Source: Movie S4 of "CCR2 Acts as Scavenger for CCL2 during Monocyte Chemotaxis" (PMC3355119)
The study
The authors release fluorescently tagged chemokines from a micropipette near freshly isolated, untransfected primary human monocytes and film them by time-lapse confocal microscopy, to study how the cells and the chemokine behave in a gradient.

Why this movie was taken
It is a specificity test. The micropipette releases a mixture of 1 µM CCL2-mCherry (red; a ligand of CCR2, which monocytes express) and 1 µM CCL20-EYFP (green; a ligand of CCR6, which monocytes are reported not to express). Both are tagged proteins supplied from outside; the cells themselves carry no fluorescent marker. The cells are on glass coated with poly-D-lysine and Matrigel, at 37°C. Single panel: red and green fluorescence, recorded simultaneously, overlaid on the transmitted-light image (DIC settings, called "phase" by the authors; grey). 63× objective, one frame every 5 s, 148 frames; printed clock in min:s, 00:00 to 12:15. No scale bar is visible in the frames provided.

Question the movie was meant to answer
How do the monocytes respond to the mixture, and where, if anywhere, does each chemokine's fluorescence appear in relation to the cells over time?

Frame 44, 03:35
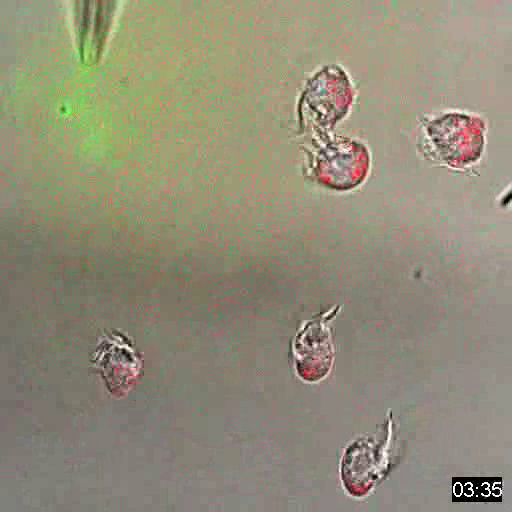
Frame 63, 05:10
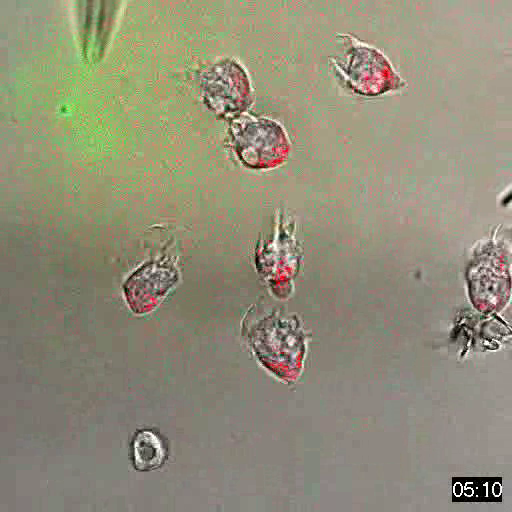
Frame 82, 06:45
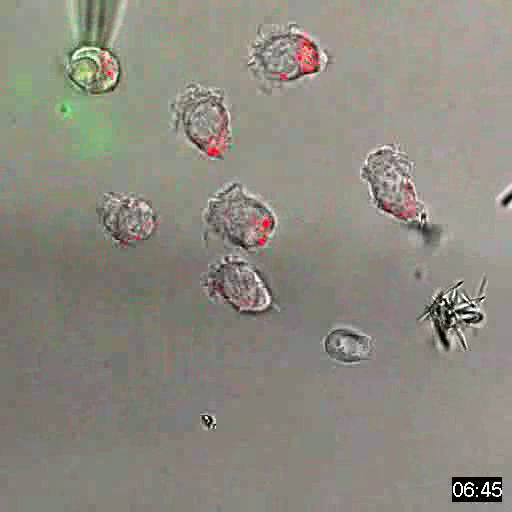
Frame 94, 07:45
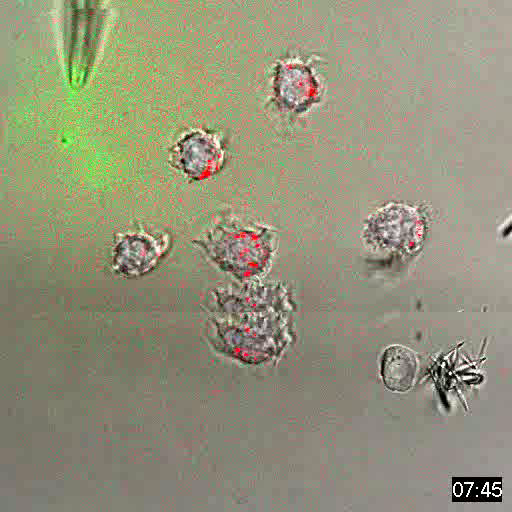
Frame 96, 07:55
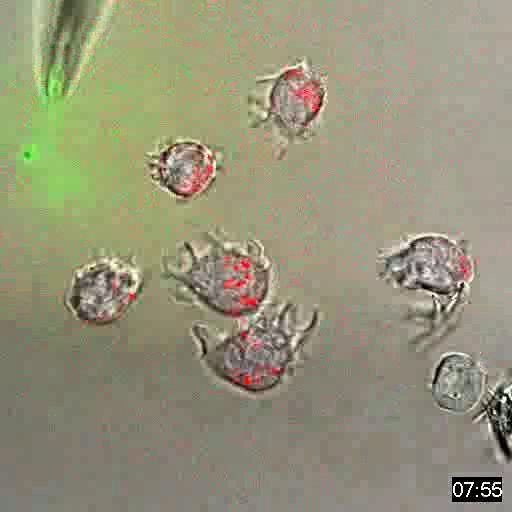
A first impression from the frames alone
Large round vacuoles, possibly macropinosomes, appear before pipette contact; the plugging cell's EYFP-bright compartment may be one of them. Seen: The upper cell carries a sharply outlined, pale round body at 05:15-05:55, before its spikes reach the pipette mouth at about 06:00. At 06:45-07:20 the same cell, now on the tip, holds a round compartment of broadly similar size with CCL20-EYFP and weaker mCherry-range signal, above the fallen haze. Pale round bodies also appear in the central cell (about 04:30-05:15), lower-middle cell (04:10) and debris-hauling cell (05:55). Balloon-like closed lobes form at the fronts of the central cell (04:30) and lower-left cell (04:50). Known: Ruffling monocytes and macrophages can take up fluid by macropinocytosis. Inference: Closing veils may gulp the mixture, so CCL20 could enter without a receptor while CCL2 also enters through CCR2. My earlier reading, mixture trapped at the pipette, did not consider a vacuole that was already there. The pale tint before contact may only be refracted plume light, and continuity between the two bodies is not proven.

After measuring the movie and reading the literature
Fluid-filled pocket forms as monocyte plugs pipette
One monocyte that plugged the pipette showed a compartment tinted by both chemokines, and this was a new structure at the pipette mouth rather than the clear vacuole the same cell had carried earlier, which had already disappeared.

Several tests that would settle this cannot be run here: raw channels, z-stacks, dextran, an inhibitor. Closure of any vacuole, and the cause of any of them, is therefore untested. The first reader's proposed link was tested and came out against it.

What is seen. The first cell to reach the pipette carries a rimmed pale body in all 10 frames from 05:15 to 06:00, roughly 3 µm across. It flattens and is gone by 06:20-06:25, on the side away from the pipette. Several frames then show no rimmed vacuole. At 06:45 a new compartment stands directly below the mouth. This is one event, and it meets the first reader's own refutation test.

The new compartment holds both colours above the outside medium in 9 of 9 frames, at about the level the plume had before plugging, and then fades. The simplest reading, an inference, is pipette fluid held in a pocket as the cell seals the mouth under the stated 15 hPa. In one of five other movies, S7, another cell forms a compartment beside the tip while the plume falls. That case is weaker: it is offset from the mouth, and its red exceeds the cell body in only 6 of 9 frames. Whether the pocket is inside the cell cannot be told, and the S4 cell is lost part-way through frame 91.

Do the vacuoles away from the tip hold the mixture? The evidence is mixed. The upper cell's vacuole is close to medium in 5 of 13 frames and clearly below it in 8, including the last frames before it vanishes. The central cell's vacuole is greener than the cell body in 9 of 9 frames but below medium in 8 of 9. A bright refractile spot is not tinted, so refraction alone is incomplete, but colour is stored in coarse blocks. Vacuoles of this kind also occur in untreated S1 and S7; none was noticed in S6 or in sampled S9 frames, which were not counted.

The plug gives a natural wash-out. In 25 of 25 mask-frames covering six other monocytes, median green lies below local medium. This argues against a lasting CCL20 store in those six cells; it does not test brief gulping. The authors' conclusion that CCL2 enters mainly through CCR2 stands. They do not discuss the vacuoles or the mouth pocket in the passages read, and Fig. 3 skips the plugging period; its 06:50 panel matches 08:50.

The nearest opened paper describes macropinocytosis in cultured human macrophages. What remains new is a single clear pipette-mouth event with a probably mechanical explanation.

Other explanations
1. The bright compartment is the earlier vacuole (first reader): about 7%. For: similar look. Against: it vanishes at 74-78, several frames show no rimmed body, and the new one is on the opposite side. 2. Sealed macropinosome formed at the mouth, taking in CCL20 without a receptor: about 25%, overlapping with (a). For: round, sharply rimmed, both dyes. Against: open connection to the pipette not excluded; fate unseen. 3. Refraction, overlying plume or codec bleed: about 35% for vacuoles away from the tip, under 5% for the bright compartment, which stays tinted when outside medium is far lower. For: tint often below medium and lost at 74-75. Against: bright-spot control not tinted. 4. Damage swelling of the cell at the tip: about 15%. For: the cell rounds up. Against: swelling alone would give dye-free vacuoles. 5. Fluid gulping as a main route of CCL2 entry: about 3%. Against: red-only endosomes, no retained green in 25 of 25 mask-frames, antagonist blocks uptake (S6; paper).

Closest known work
PMC4823870 (opened at selected passages) is the nearest: constitutive and M-CSF-driven macropinocytosis in human monocyte-derived macrophages and dendritic cells, vacuoles under and over 3 µm, PI3K-sensitive. Same: cell lineage and vacuole size. Differs: 7-day cultured cells, dextran, no chemokine gradient or pipette. PMC3355119 (source; opened): same movie; concludes no fluid uptake. PMC9630563 (abstract only): review of ruffle closure giving large vacuoles that then shrink in immune cells. PMC3211838 (abstract only): vesicle inflated at a micropipette tip in lipid systems; physical analogy only. What is left as new: one clear case, plus one weaker one, of a chemotaxing fresh monocyte forming a fluid-holding compartment at a chemokine pipette. Six searches found no report of that; they cover titles and abstracts only.

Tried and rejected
The automatic tracker in a check drifted onto other bright spots and its first-vacuole values were discarded; a check uses hand-seeded, locally refined centres. Half-maximum compartment area mixes in tip and debris glow and was not used for growth. A check returned no output and was rerun as a check. My earlier reading that the first vacuole's tint matches medium rested on 4 chosen frames; over all 13 it matches in 5, so I lowered that probability. S7 red is not used as proof of dye entry, since it exceeds cell body in only 6 of 9 frames and endosomes are near. The plume-off test has no vacuole away from the tip followed through it, since the vacuoles measured earlier were last measured at frames 63 and 76, so it speaks to lasting stores, not to brief fluid uptake. No vacuole rate was computed for S6 or S9.

